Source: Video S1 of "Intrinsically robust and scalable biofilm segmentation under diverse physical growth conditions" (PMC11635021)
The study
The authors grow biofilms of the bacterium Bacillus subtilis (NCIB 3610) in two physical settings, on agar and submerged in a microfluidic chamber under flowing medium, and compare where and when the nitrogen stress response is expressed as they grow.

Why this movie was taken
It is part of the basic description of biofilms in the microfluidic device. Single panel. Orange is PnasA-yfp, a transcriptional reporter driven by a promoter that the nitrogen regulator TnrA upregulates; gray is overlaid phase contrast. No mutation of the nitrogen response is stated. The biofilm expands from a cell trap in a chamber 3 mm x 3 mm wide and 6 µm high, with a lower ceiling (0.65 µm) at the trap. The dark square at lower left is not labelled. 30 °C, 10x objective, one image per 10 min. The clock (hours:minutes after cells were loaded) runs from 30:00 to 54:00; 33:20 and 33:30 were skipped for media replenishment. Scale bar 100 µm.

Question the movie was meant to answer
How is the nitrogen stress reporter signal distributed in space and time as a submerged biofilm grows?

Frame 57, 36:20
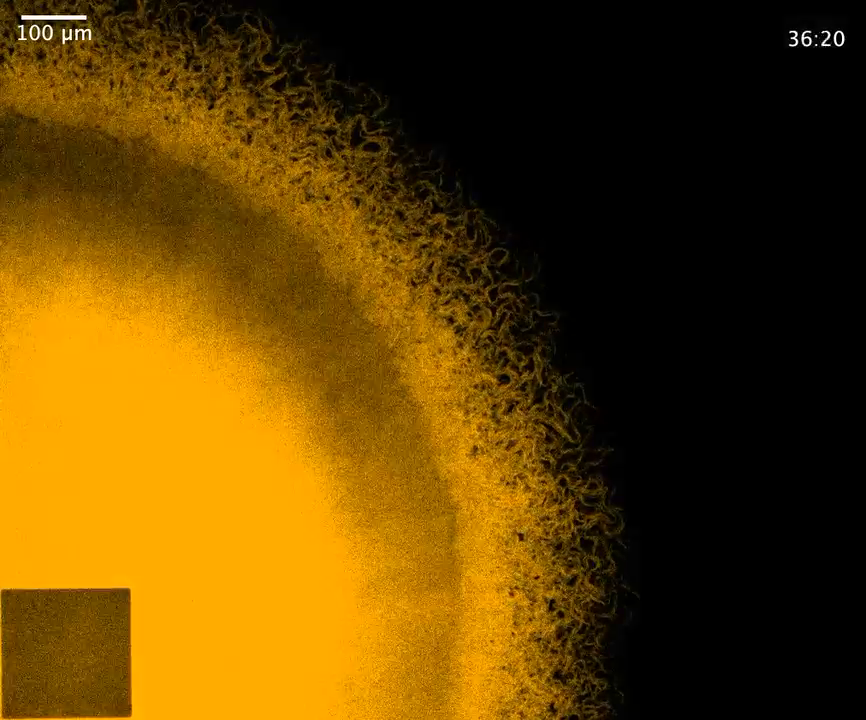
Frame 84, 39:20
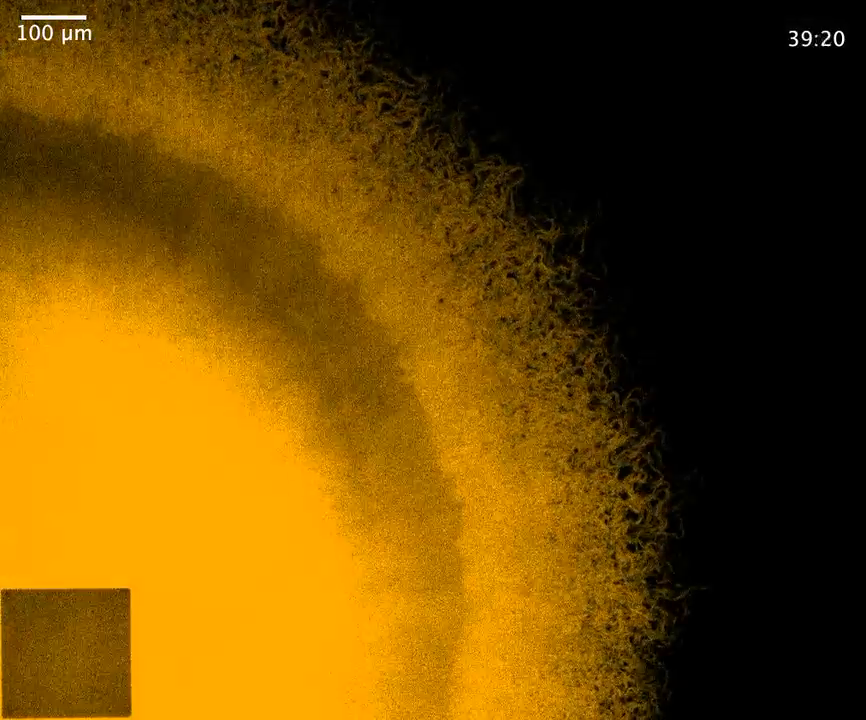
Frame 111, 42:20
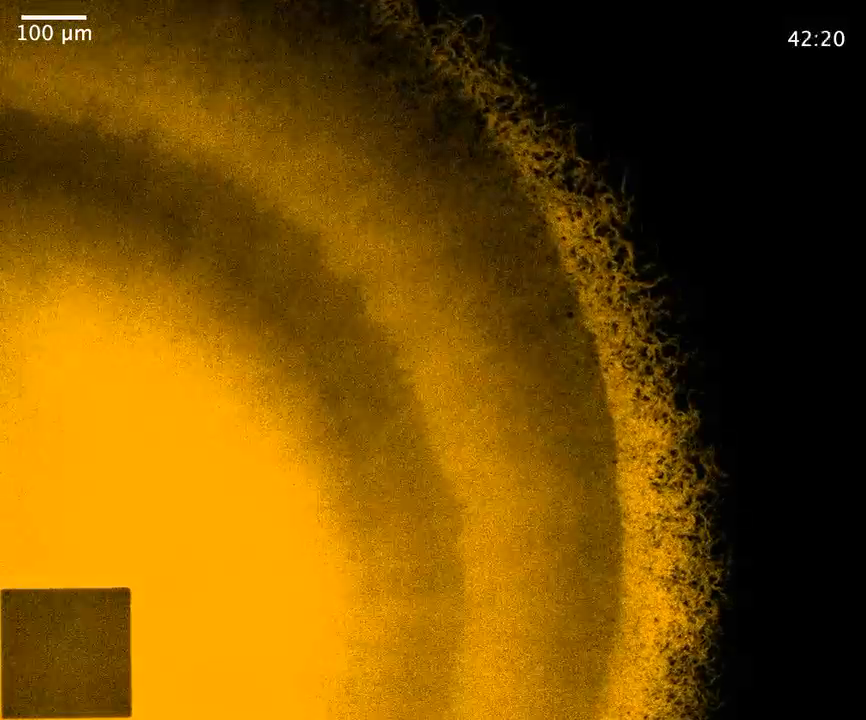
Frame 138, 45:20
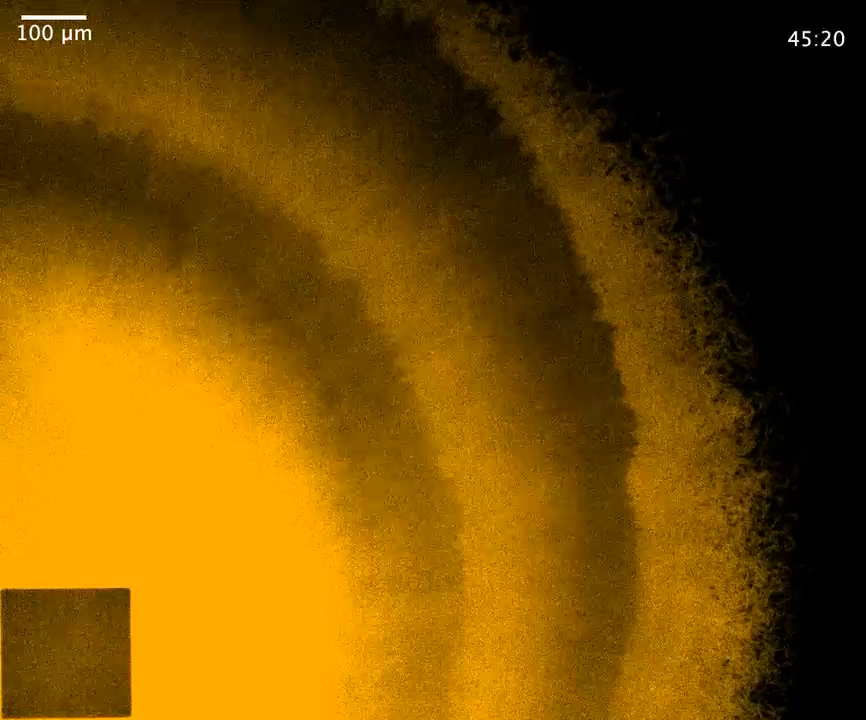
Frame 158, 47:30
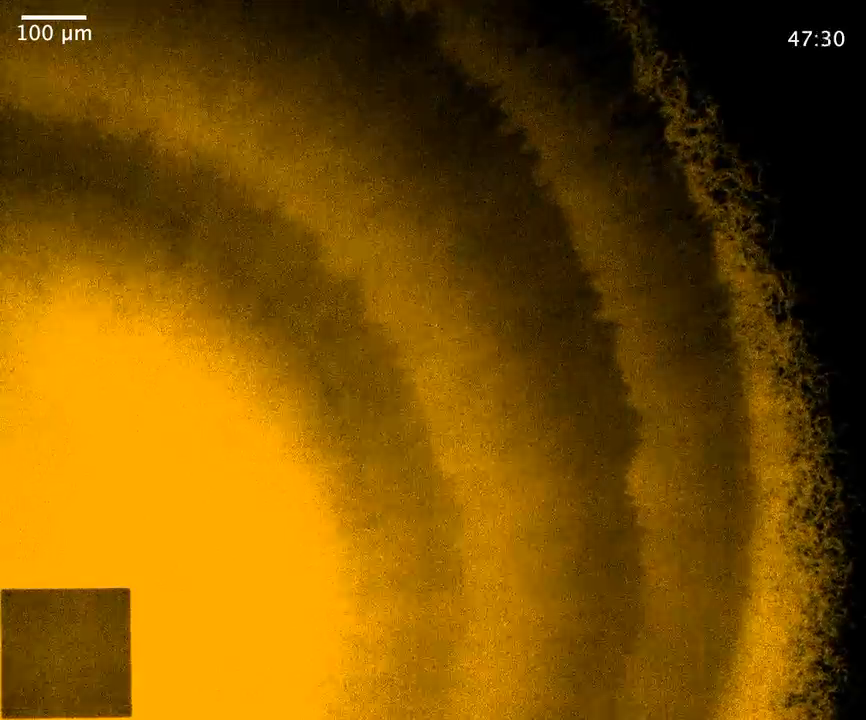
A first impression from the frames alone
PnasA-yfp pulses about every six hours at the growing margin and is left behind as asymmetric rings. Seen: rim signal peaks near 36:50, 42:50 and 48:40-49:00. New borders appear near 41, 46-47 and 52 h. Each low band fades gently on its trap side and ends abruptly on its outer side, and older borders stay nearly fixed while the front moves on. A plain diffusion gradient should give one smooth zone that follows the front. Known: nasA is TnrA-activated and reports nitrogen limitation. Inference: a temporal oscillation of nitrogen stress at the edge is converted into a spatial pattern by growth. The abrupt outer edge suggests fast, threshold-like switching on followed by slow loss. Only about three peaks are in view, so regularity is suggestive.

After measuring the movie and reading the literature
Six-hour nitrogen stress pulses leave growth rings
In both movies the edge of a growing submerged Bacillus subtilis biofilm raises and lowers its nitrogen stress reporter about every six hours and leaves pulses behind as rings, which is the main result of the source paper.

A submerged Bacillus subtilis biofilm spreads from its trap while a reporter of nitrogen limitation brightens and dims at its margin. The first reader saw six-hourly pulses left behind as lopsided rings. Mechanism was not tested here: both movies are wild type, and mutants exist only as figures.

What is seen agrees with the reader. In 6 of 6 sectors of one biofilm the rim peaks near 37.0, 42.9 and 48.8 h. Ring 1's border stays within 2 px for 17 h; rings 2 and 3 creep outward 13-20 px. The inner edge is steeper than the outer fade on 76 of 76 radii for ring 1 and 75 of 76 for ring 2.

Several measurements limit this. Whole-field brightness steps fall near all three peaks, and the first border appears at media replenishment. Dividing by an old zone leaves peaks two and three but scatters the first, so only one interval is clean. Peaks are more tightly aligned across angles than troughs, so the steps may shape peak timing. They do not make the pulses: in 6 of 6 sectors, cycles two and three reach half-rise before the brightening step, while the trap dims, and old zones change only 8% and 2%. Entrainment by unseen fluid events stays possible.

Video S2 (1 of 1) repeats the rings at 36.1, 42.7 and 48.5 h. Two of three bands add a weak peak at about 51.5 h, against strict regularity. Asymmetry is weaker and reverses in one averaged profile. CFP shows no peak, but could hide rings below 10% or 30%, and is saturated at the first ring.

The source paper explains the rings by a TnrA-glutamine feedback in an active rim, with growth turning time into space. It reports the same period, control, mutants and scaling. The finding is its central result.

Left over is the steep inner edge, drawn in Figure 2D but undiscussed in the text. Threshold-like switching is unproven: the rise is quicker than the fall in 6 of 6 sectors, but tissue just inside the border also responds, then loses more signal. New borders form 84-101 px behind the front, not at the confluent edge.

A weak lead: the front slows to 9-14 um/h in one pulse and runs at 50-67 um/h in the next trough, unrepeated in Video S2, with growth halting already known.

Verdict: real, well described, already published.

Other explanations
(1) Instrument, focus or media events as the whole cause. For: whole-field steps near all three rim peaks; first border at the 33:20-33:30 replenishment; Video S2 has background steps near 42 and 47.1 h. Against: in cycles 2 and 3 the rim reaches half-rise at 41.7-42.0 and 47.6-48.1 h in 6 of 6 sectors, before the brightening steps and while the trap square is dimming; steps are only 8% and 2%; mutants lose rings. 0.03; but cycle 1 is contaminated. (2) Near-6 h fluid events entrain or trigger a real oscillator. For: similar clock times in both movies and peaks aligned across angles. Against: published single periods scatter about 3-12 h. Not testable here; 0.08. (3) Thickness or density rings: no CFP peak, within the detection limits above; 0.01. (4) Diffusion zone following the front: borders stay while the front moves; below 0.01.

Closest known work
PMC11635021 (opened, source) is the nearest: same movie, rings, period, control and mechanism. Left over: only the measured edge asymmetry, visible in its Fig. 2D, and a weak front-speed lead. PMC8754390 (Chou et al. 2022, Cell; tried, not readable): original agar rings, known here through the source paper; it may discuss the asymmetry. PMC9426452 (passages): commentary listing these rings among rhythmic colony patterns. PMC7509427 (passages): model of a synthetic oscillator leaving static rings when the interior stops oscillating. PMC7101430 (passages): models periodic halting of B. subtilis biofilm growth, related to the front-speed lead.

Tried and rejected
Drift (at most 0.4 px). Duplicate frames (encoding). Saturation (core only for the rings measured). Border set by the edge of the confluent zone: texture edge 26-55 px behind the front, new border 84-101 px. Whole-field steps as sole cause. Regular 6 h timing from this movie alone: only one clean interval. Front-speed modulation as general: not repeated. CFP as a complete control: partial, see detection limits.

